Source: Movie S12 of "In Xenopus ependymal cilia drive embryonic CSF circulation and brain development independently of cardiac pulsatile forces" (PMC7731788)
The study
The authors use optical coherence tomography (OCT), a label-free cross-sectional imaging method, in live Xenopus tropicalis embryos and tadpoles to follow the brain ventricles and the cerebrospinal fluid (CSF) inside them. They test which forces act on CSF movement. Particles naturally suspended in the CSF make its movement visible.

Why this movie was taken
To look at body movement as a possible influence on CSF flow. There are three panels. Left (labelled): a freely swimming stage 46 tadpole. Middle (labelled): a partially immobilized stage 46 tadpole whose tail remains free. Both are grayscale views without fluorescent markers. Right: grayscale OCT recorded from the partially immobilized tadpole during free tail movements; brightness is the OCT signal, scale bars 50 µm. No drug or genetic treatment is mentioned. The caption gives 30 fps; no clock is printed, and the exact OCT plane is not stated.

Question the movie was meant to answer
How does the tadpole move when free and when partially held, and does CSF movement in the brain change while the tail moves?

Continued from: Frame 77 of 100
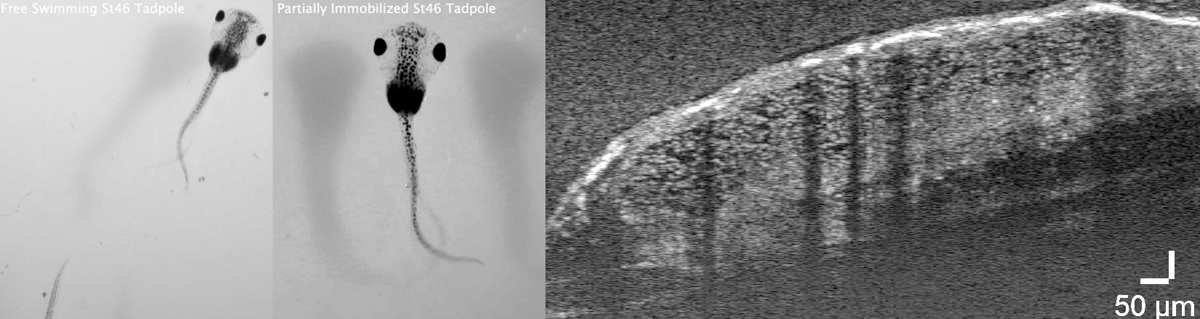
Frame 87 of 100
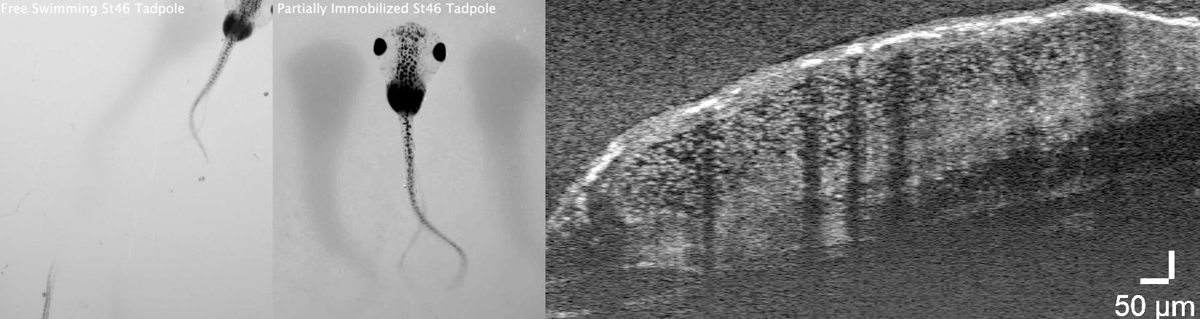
The swimming rhythm continues in both tadpoles, and its apparent irregularities still coincide. Both tails keep a similar side for two consecutive frames early in this interval and again about five frames later, and the free animal's longest step falls between the first such pair. Two independent spinal circuits would not stumble together at such regular intervals, so frames are probably missing at a fixed cadence from both swimming panels.

The free tadpole's strokes carry it roughly along its starting head axis by about three-quarters of its eye spacing, longer than before mainly because this interval is longer. Its head is leaving view, so recoil and steering can no longer be judged, although nearby specks stay put.

In the restrained animal, the skin and brain tissue stay in register in OCT through these strokes. CSF particles still stream tailward along the hindbrain floor at roughly 90 µm/s and return rostrally above, and the midbrain region keeps its opposed ventral and dorsal streams. The hindbrain particle stream shows no double steps, so the missing frames do not distort the OCT flow and the panels need not share timing.

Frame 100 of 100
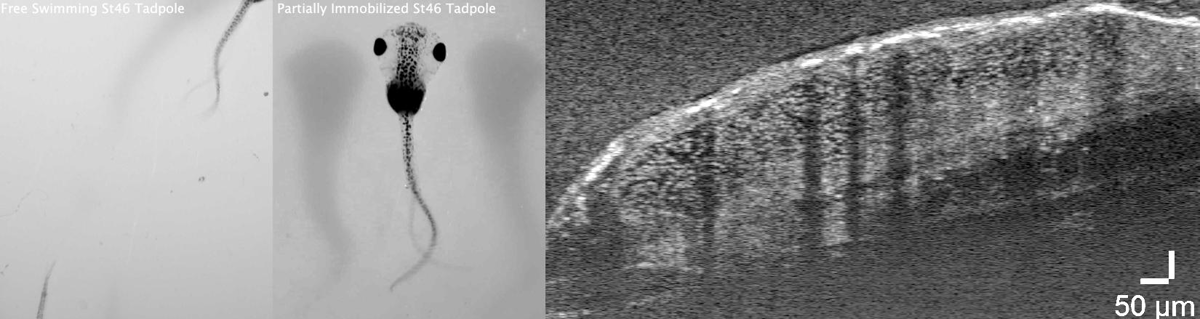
The swimming rhythm persists in both tadpoles to the end, and the free animal's tail drives its head and trunk out of view. It advances about half its eye spacing in the first seven frames and keeps going on roughly the same heading, past specks that stay put. Its own strokes, more than drifting water, therefore supply the propulsion. The restrained tail keeps reshaping its distal half over a nearly stationary base. Both tails still show same-side pairs at the same moments, about every fifth frame, as expected of missing frames. The other tadpole's tail tip remains in the field, having slowly shifted sideways.

In OCT, hindbrain CSF is still circulating as at the start, tailward along the floor at roughly 85 µm/s and rostrally beneath the roof, with slower opposed streams in the midbrain region and almost no drift in the forebrain chamber. Skin and brain tissue again stay in register.

Overall, tail beating neither displaces the imaged head tissue nor visibly reverses or rhythmically pulses the hindbrain CSF. Synchrony between panels is not stated and no still-tail period is shown, so only the whole recording can be judged: a constant, small effect of tail movement is not excluded, and cilia and heartbeat are untested here.

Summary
Spinal circuits contract left and right tail muscles alternately, and the bending tail pushes the body forward; in principle, it could also squeeze or shake CSF. The movie lasts about 3.3 s at the stated 30 fps, and both tadpoles beat their tails throughout. The free tadpole advances about four eye spacings by frame 66 (2.2 s), turning roughly 25° left; its head leaves view around frame 87. The restrained tadpole keeps its head and trunk still while its distal tail sweeps into bows and S-bends. Sampling is too coarse for beat frequency, and both swimming panels probably lose about every fifth or sixth captured frame. In OCT, CSF particles circulate throughout. In the hindbrain ventricle they run tailward along the floor at roughly 70–95 µm/s and return rostrally under the roof. Midbrain flow is slower and forebrain flow slowest. Skin and brain tissue stay in register.

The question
The movie answers this in part. Tail strokes propel the free tadpole, while the restrained one beats its tail without moving its head. CSF keeps flowing during tail movement: the hindbrain circulation keeps its direction from frame 1 to 100, and a rhythmic modulation above about a tenth of the floor stream's mean speed should have been detectable but was not seen. The pattern matches another stage 46 recording of this study and published flow fields [PMC6470164]. There is no still-tail period, and panel synchrony is not stated, so a small constant effect is not excluded. Tracking before, during and after tail movement would be needed.

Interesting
First, neighbouring CSF streams run in opposite directions inside single chambers. This suggests drive from the walls, probably cilia, more than whole-column pumping. I am confident of the pattern, less of the cause; recordings with stopped cilia would test it.

Second, the dorsal midbrain stream stalls around frames 46–56, then surges rostrally around frames 61–66 (about 2.0–2.2 s) while tail beating continues. I am fairly sure of the event. Heartbeat, pressure changes or out-of-plane flow could cause it; simultaneous heart, tail and OCT recording would separate these.

Third, the free tadpole's leftward turn builds up mostly before frame 31. Steering, unequal muscle drive or current could cause it; repeated swims with bilateral muscle recordings would test this.

